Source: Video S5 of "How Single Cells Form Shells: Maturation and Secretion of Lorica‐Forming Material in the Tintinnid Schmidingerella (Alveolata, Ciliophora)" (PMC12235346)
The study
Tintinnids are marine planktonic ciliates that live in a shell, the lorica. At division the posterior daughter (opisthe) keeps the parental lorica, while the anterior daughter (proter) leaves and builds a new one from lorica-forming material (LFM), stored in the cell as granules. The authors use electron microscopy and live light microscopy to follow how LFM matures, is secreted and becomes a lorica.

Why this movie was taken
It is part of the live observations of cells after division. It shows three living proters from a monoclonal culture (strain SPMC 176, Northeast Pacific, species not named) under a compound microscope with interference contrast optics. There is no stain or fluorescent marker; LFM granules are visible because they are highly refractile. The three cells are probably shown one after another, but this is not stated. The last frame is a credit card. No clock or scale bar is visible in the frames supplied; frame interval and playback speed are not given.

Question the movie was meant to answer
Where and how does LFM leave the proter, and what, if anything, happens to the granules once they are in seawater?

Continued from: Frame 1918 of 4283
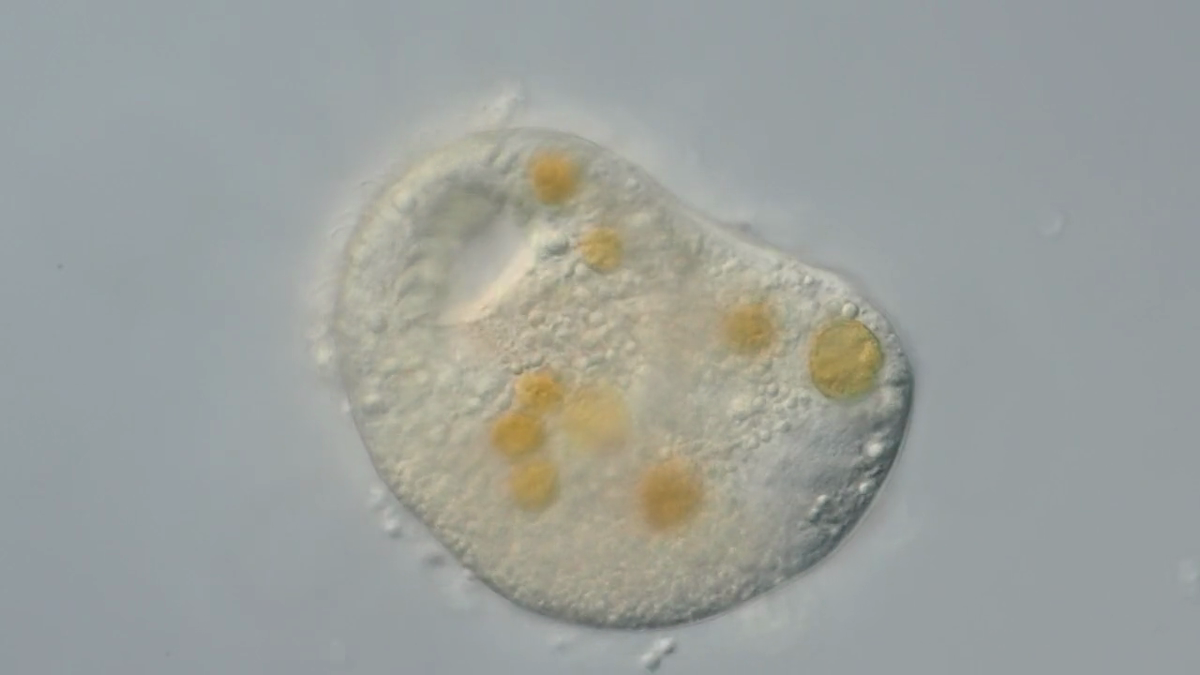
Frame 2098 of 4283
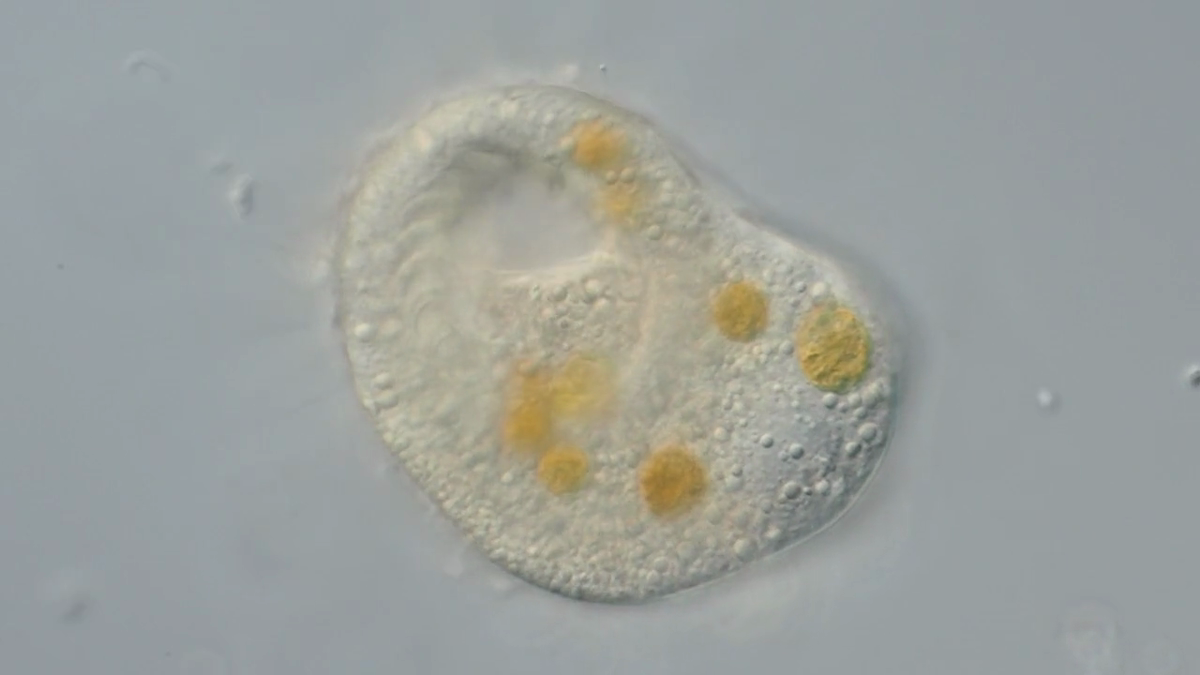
The second proter keeps pumping the floor of its peristomial cavity: the clear space opens, narrows, reopens and narrows again, exposing fine curved cilia when wide. A faint curved band running from the oral area toward the food vacuoles borders the wide space. It persists when the space narrows, with refractile globules filling the gap, which favours a floor bulging inside a fairly stable rim. Schmidingerella's peristomial field is normally vaulted within a raised rim (PMC11853588), so a bulging floor may exaggerate a resting shape. A fade to black near the start is a cut, but the cycles after it are continuous.

The posterior store remains substantial. Deeper or shallower focus now resolves separate round globules of mixed size over a smooth, pale zone, while finer granules pave the adjoining margin. Their greater clarity is not evidence of growth or depletion.

Outside, clumps appear beside one flank and behind the posterior, but are absent there by the end, leaving scattered particles. Pumping and ciliary currents probably move them. None is seen crossing the surface, visibly swelling or fusing into a wall.

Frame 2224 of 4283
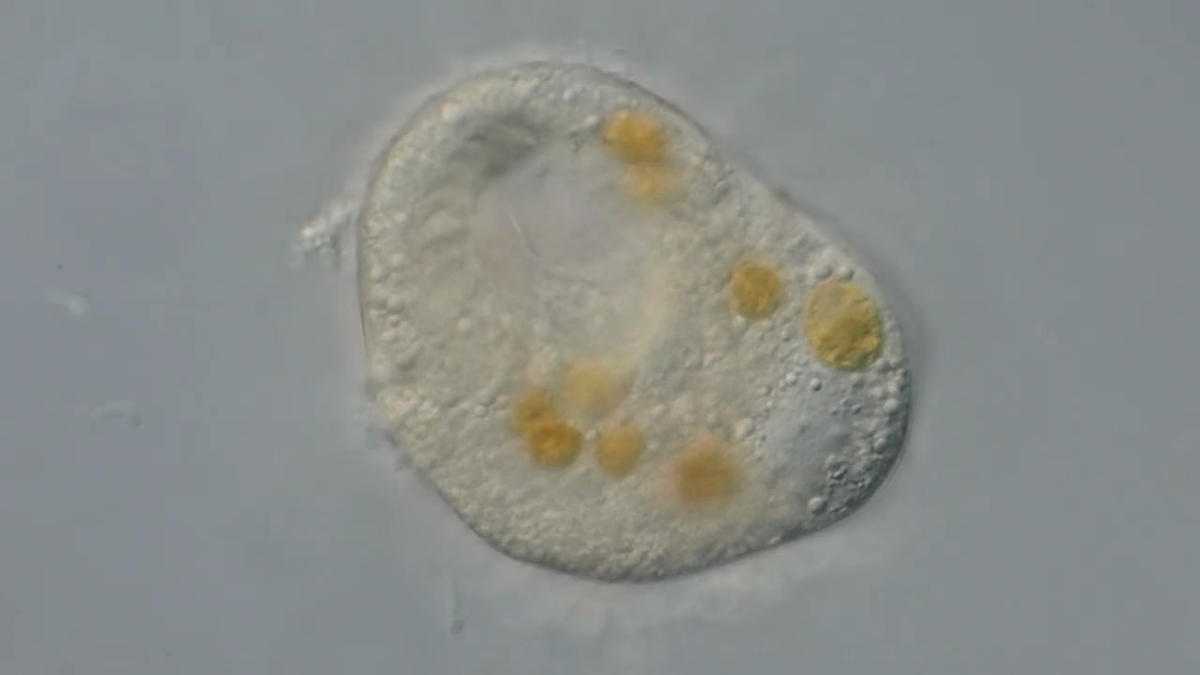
The second proter is still pumping its peristomial floor, apparently without spending the globules stored there. The cavity opens wide, narrows as the floor bulges back in, then reopens to show curved cilia. In the narrow phase the same region again holds densely packed globules, as it did before the cavity opened. If they are LFM, the intervening expansion did not visibly empty this store, which weakens the case for the pumping itself driving release, although small losses would go unnoticed.

Outside, refractile material stays beside the anterior flank through these cycles and ends as a short, ragged tuft projecting from it. Probably it is sticky secreted material caught there, since nearby loose particles come and go; local release is possible. Its beads are less distinct than before, perhaps from tight packing or blur, so fusion is not shown. Larger globules still line the posterior edge, around a smooth zone that could be a nuclear nodule or a vacuole. None crosses the surface.

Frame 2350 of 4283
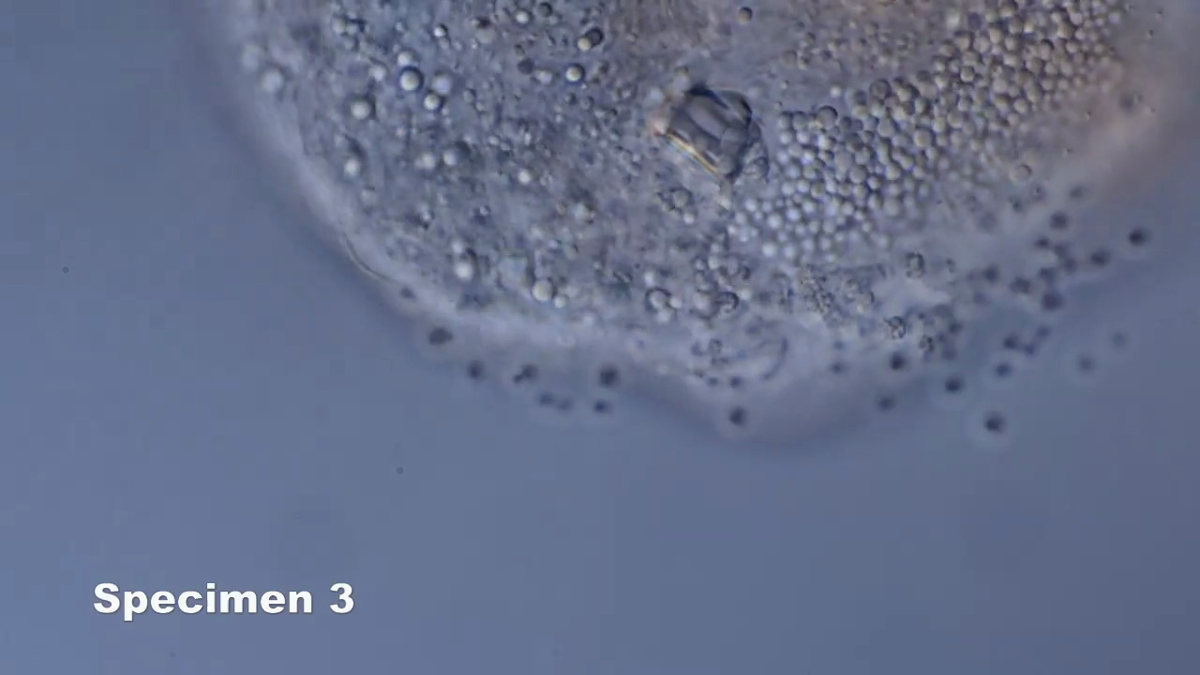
The second proter leaves the view with its store still in place: globules pack the bulging peristomial floor, then the cavity is wide again with cilia inside. Fades to black bracket this short take, so its timing relative to the earlier ones is unknown, but pumping also recurred within uninterrupted takes and is not a product of the editing. The tuft at the anterior flank now resolves into a clump of beads, favouring adhesion over fusion.

The third proter, seen only in part at apparently higher magnification, holds a dense patch of similar-sized globules beside one margin, while mixed sizes lie scattered elsewhere. Many separate beads of roughly similar size lie beyond the margin, most numerous beside that patch, which suggests local LFM release. Their darker look probably reflects a different focal plane, and some may lie under the blurred cell edge. Flattening could also have forced material out, and no crossing is visible. The angular inclusion is probably ingested prey hard parts. No sheet forms outside.

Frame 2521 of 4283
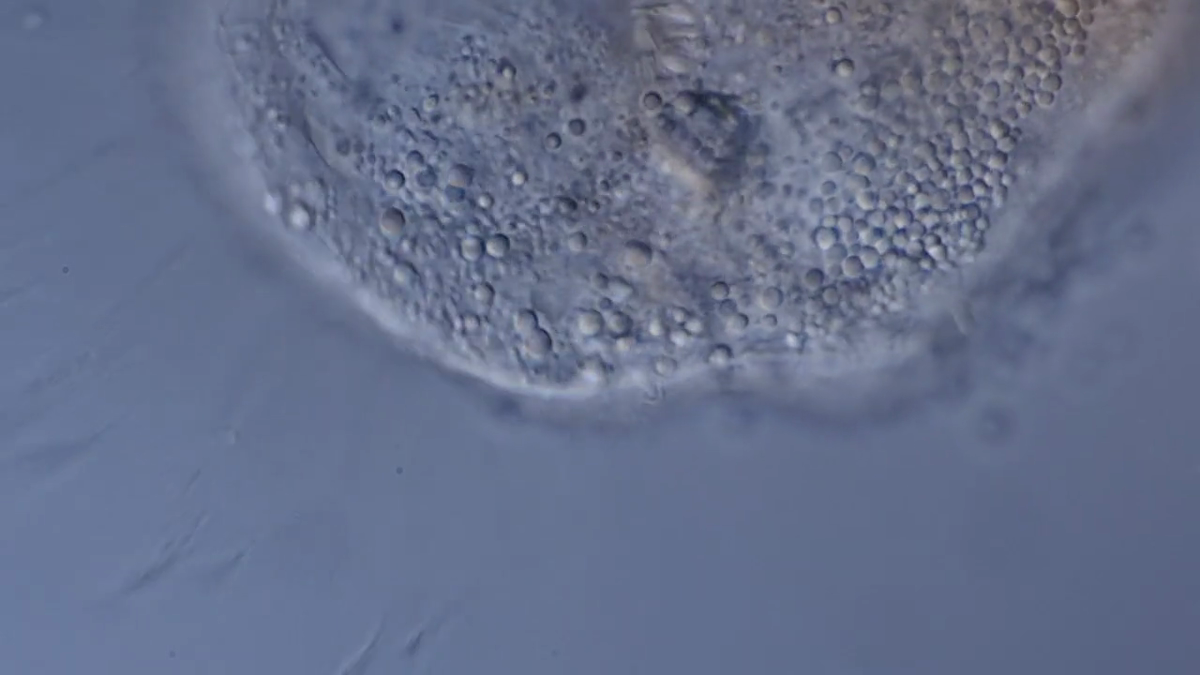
The third proter probably has LFM that has already left the cell and settled in a separate layer, and this layer differs in texture from the store inside. When focus reaches it, more than a hundred outside beads appear, many of them raspberry-like: clusters of spherules that look smaller than the smooth globules packed inside. If these are LFM, the cell may have released mainly its small granules, which then stuck together; or release and contact with seawater may have changed larger ones. No bead is followed through that change, so the source stays open. The earlier difference in darkness was indeed focal.

The layer continues beneath or over the cell edge, and its beads stay put as focus moves away, so they probably adhere to the glass. Their disappearance is not dispersal. Deeper focus reveals the curved peristomial wall and cilia, with membranelle tips sweeping the water by the end. The dense globule patch persists near the bead-rich margin, but no crossing is seen and no sheet forms.

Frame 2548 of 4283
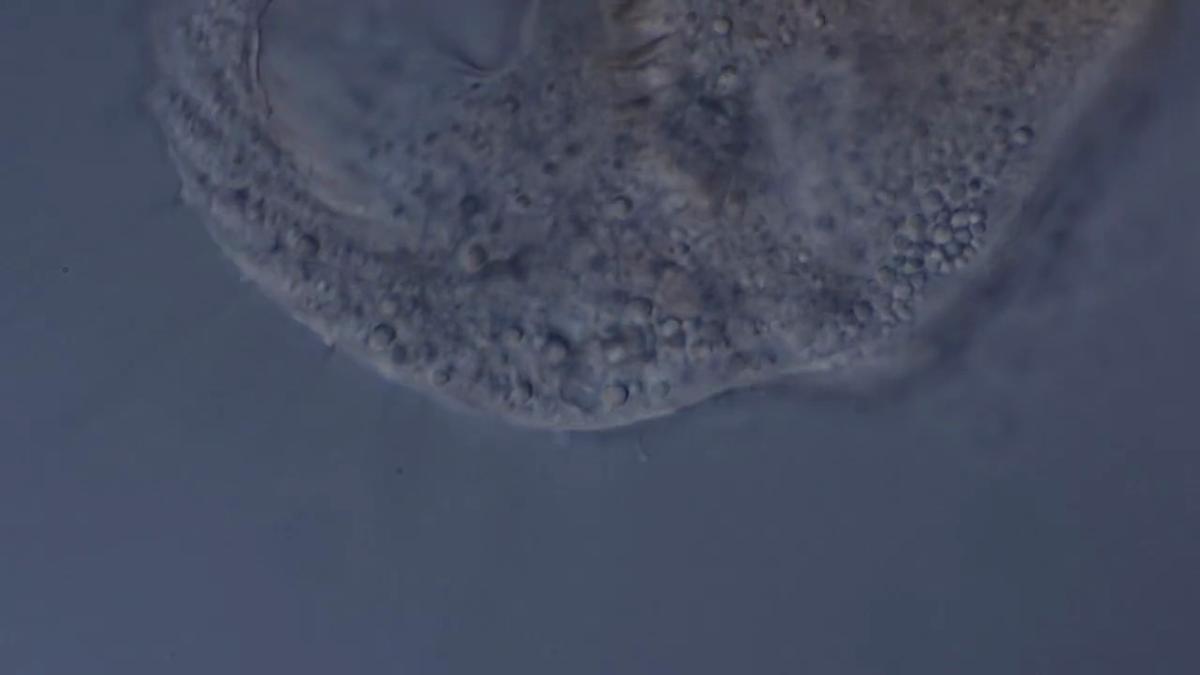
The third proter probably carries its large-globule store as a shallow layer beneath its surface, as in the other two cells. The picture fades to black and returns on what looks like the same cell at a different focal plane, so the elapsed time is unknown. In this plane, the broad globule patch shrinks to a narrow cluster just inside the same margin, and the cytoplasm behind it is paler, with an ill-defined clear area that may be a nuclear nodule or vacuole. Since focus changed too, this smaller cluster is not evidence of export.

The wide peristomial cavity with its curved wall now lies in view, with dark cilia or membranelles at its inner side. Fine granules and scattered globules fill the cytoplasm between that wall and the cell margin, which is now sharp and mostly smooth. No globule crosses it. Material outside the globule-rich margin is blurred, so its texture and any change in seawater cannot be judged here.

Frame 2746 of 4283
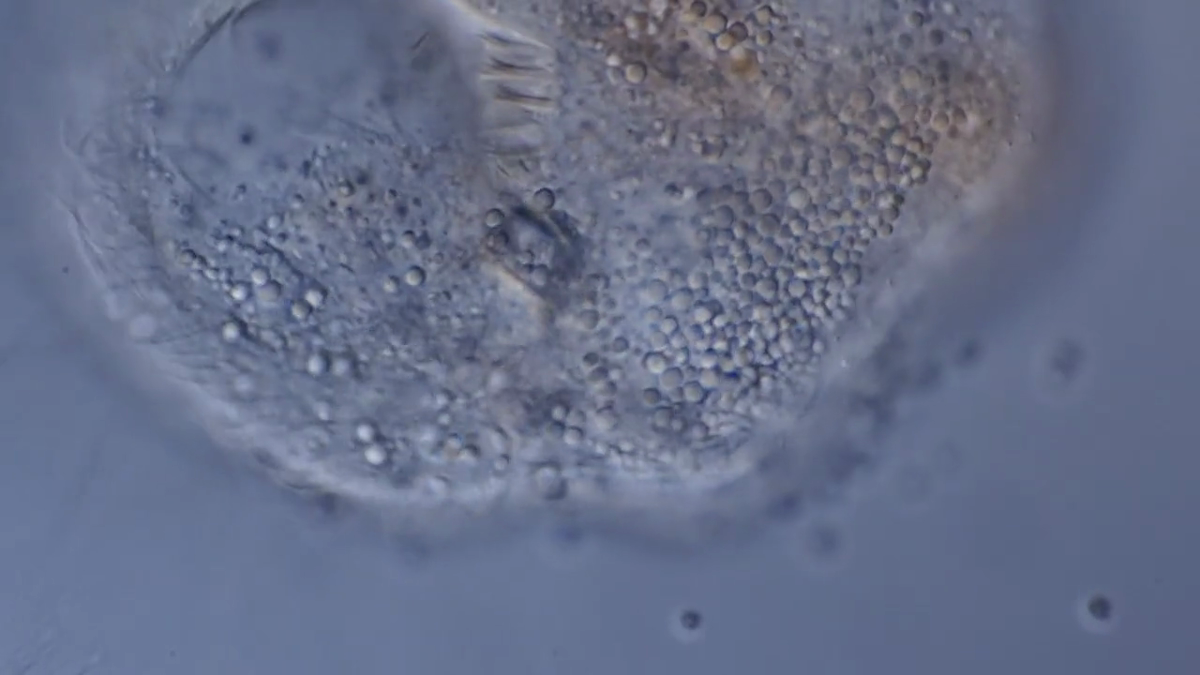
The third proter still holds a very large store of LFM. As focus moves to the surface, the narrow cluster opens into a continuous sheet of hundreds of closely packed, fairly uniform globules, extending from the pigmented food mass to the bead-rich margin. That confirms a broad, shallow layer. Larger, sparser globules lie on the peristomial side, near the membranelle bases, so the cell may hold two size classes, perhaps differing in maturity or content.

Outside, dark beads come into focus in another plane, most densely beside the sheet but also along the rest of the margin. Many keep their places as focus changes, so they probably adhere to the glass. Of two sharp single beads in the water at the end, one has moved away from the cell while the cell stayed still, so some of this material is free to drift. A round body now straddles the margin, but a dark bead lay there earlier; it is probably that bead out of focus, not exocytosis. No wall forms.

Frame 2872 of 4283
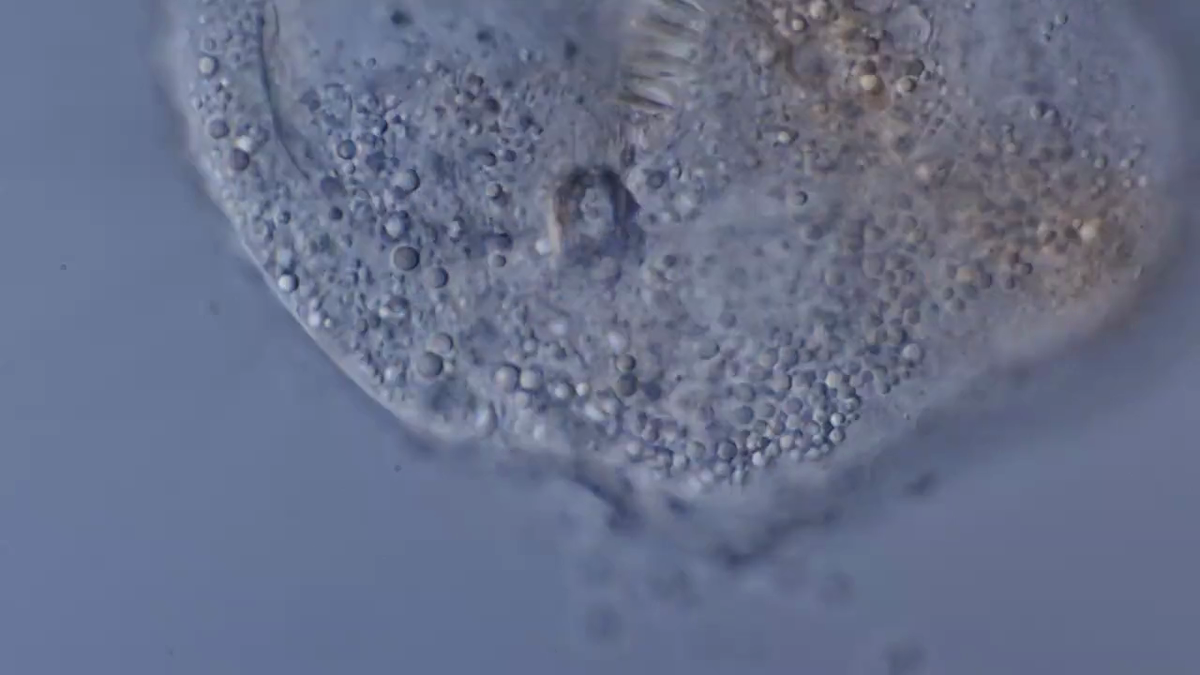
The third proter keeps its large-globule store as a shallow sheet while much of the material outside stays fixed beside it. Over several surface views the sheet lines the posterior margin, and dark beads hold the same arrangement just beyond it; the opposite flank is nearly clean in this plane, which favours local release or local adhesion. The sheet then gives way to paler cytoplasm and a narrow marginal cluster, but deeper focus explains this better than export. Two fades to black also split the interval, and the cell lies at a different angle after each, so the views are not a continuous record.

In the deeper views two smooth, pale areas appear, probably the two macronuclear nodules many tintinnids have; vacuoles remain possible. This favours the nuclear reading of the clear area noted earlier.

After the last fade a ragged, strand-like band lies off the globule-rich corner, separated from it by a hazy zone, with blurred beads beyond. It could be beads joined into a film during the unseen gap, or a crowded row out of focus, so fusion is not shown. No globule crosses the surface.

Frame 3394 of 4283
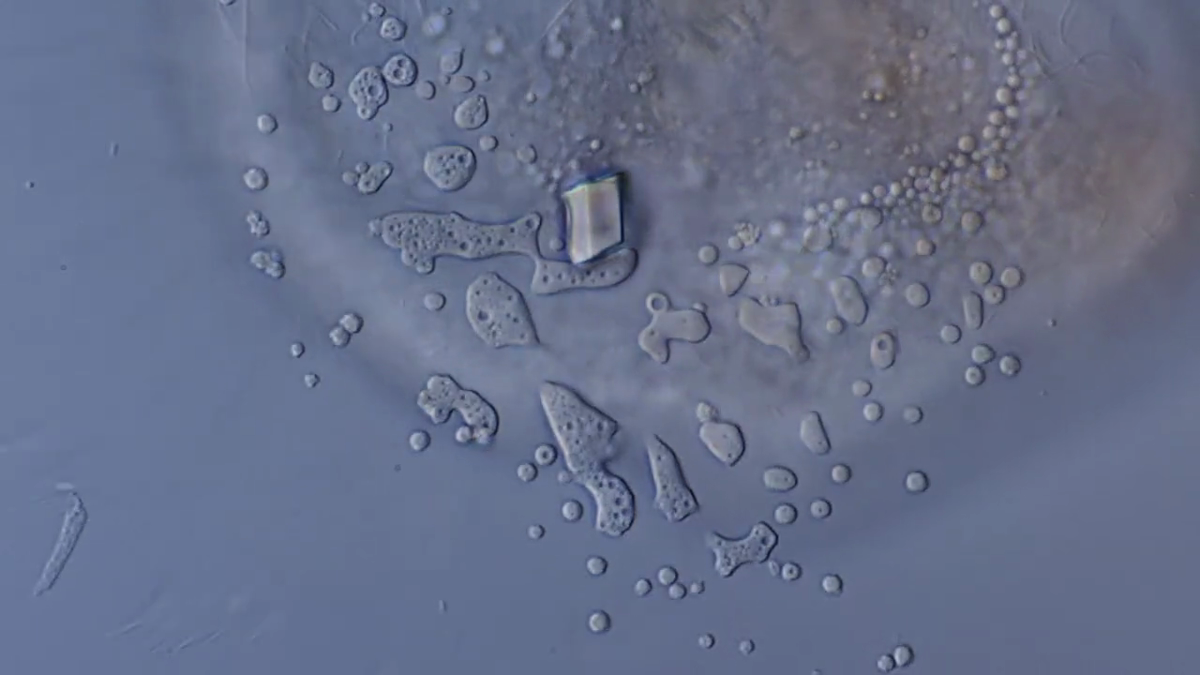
The third proter's released LFM now fuses outside the cell. A label marks this run as a fourfold time lapse of an original lasting 03.56, probably minutes and seconds. Large dark patches already lie beside the cell near its start, where separate beads and raspberry-like clumps lay in earlier views, so much merging probably happened in the unseen gap before it. When their plane comes into focus, single beads lie among larger, smooth-edged patches, several elongated or necked, as expected of viscous material spreading on glass. Beside the angular crystal, a few beads and a mottled clump touch an oval body, then become one lobed body, within about half a minute if the label spans the whole run. Their neighbours keep their shapes, so real coalescence is likely. This revises my repeated reading of separate beads without fusion.

Patches that were nearly smooth gain pits, while most single beads stay smooth. No continuous wall forms, probably because the LFM is stuck to glass, and coverslip pressure may contribute.

The crystal is sharp in this layer, with a patch pressed against it, so it may lie outside the cell, not in ingested prey. The globule sheet thins to a row as focus leaves it, so export is not shown.

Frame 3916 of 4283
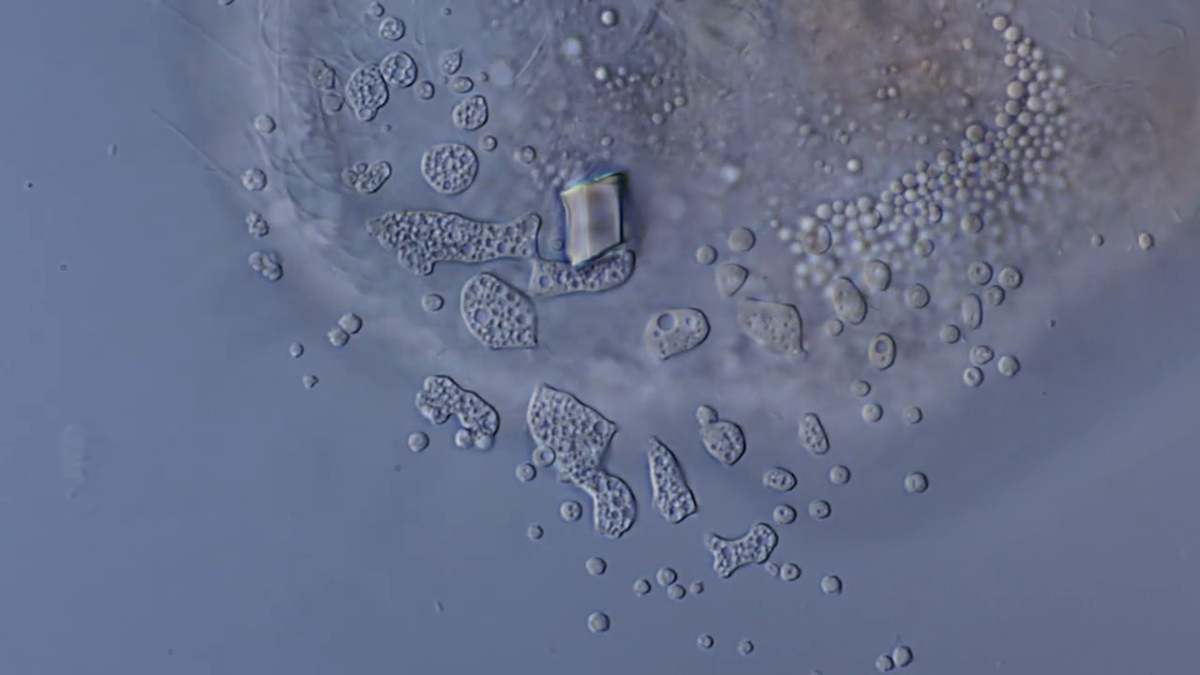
The third proter's released LFM behaves like a viscous liquid that becomes foamy outside the cell. Near the crystal, a lobed patch with a ring-like bead on its side draws in its arms and rounds into one smooth body, with the ring now resembling an internal vacuole. That fits surface tension acting after fusion. Two small mottled clumps also become smooth, rounded bodies, so some raspberry-like beads were probably aggregates caught while merging.

The larger patches then fill with many more pits, including some that were nearly smooth, while most lone beads stay plain or gain only a single spot. The outlines of two well-isolated patches grow by less than about 10% meanwhile, so the pits form mostly inside existing material, although thickness is not visible. Seawater trapped during merging cannot explain pits that keep multiplying in already fused patches; separation of a second component or modest water uptake is likelier. A finished lorica wall has at least 4.5 times the volume of the stored LFM (PMC11853588) and is alveolar in Schmidingerella, so this may be a misplaced version of normal wall formation.

The globule sheet widens and narrows with focus, without clear depletion. The crystal remains visible at the cell's level, so its position is unresolved.

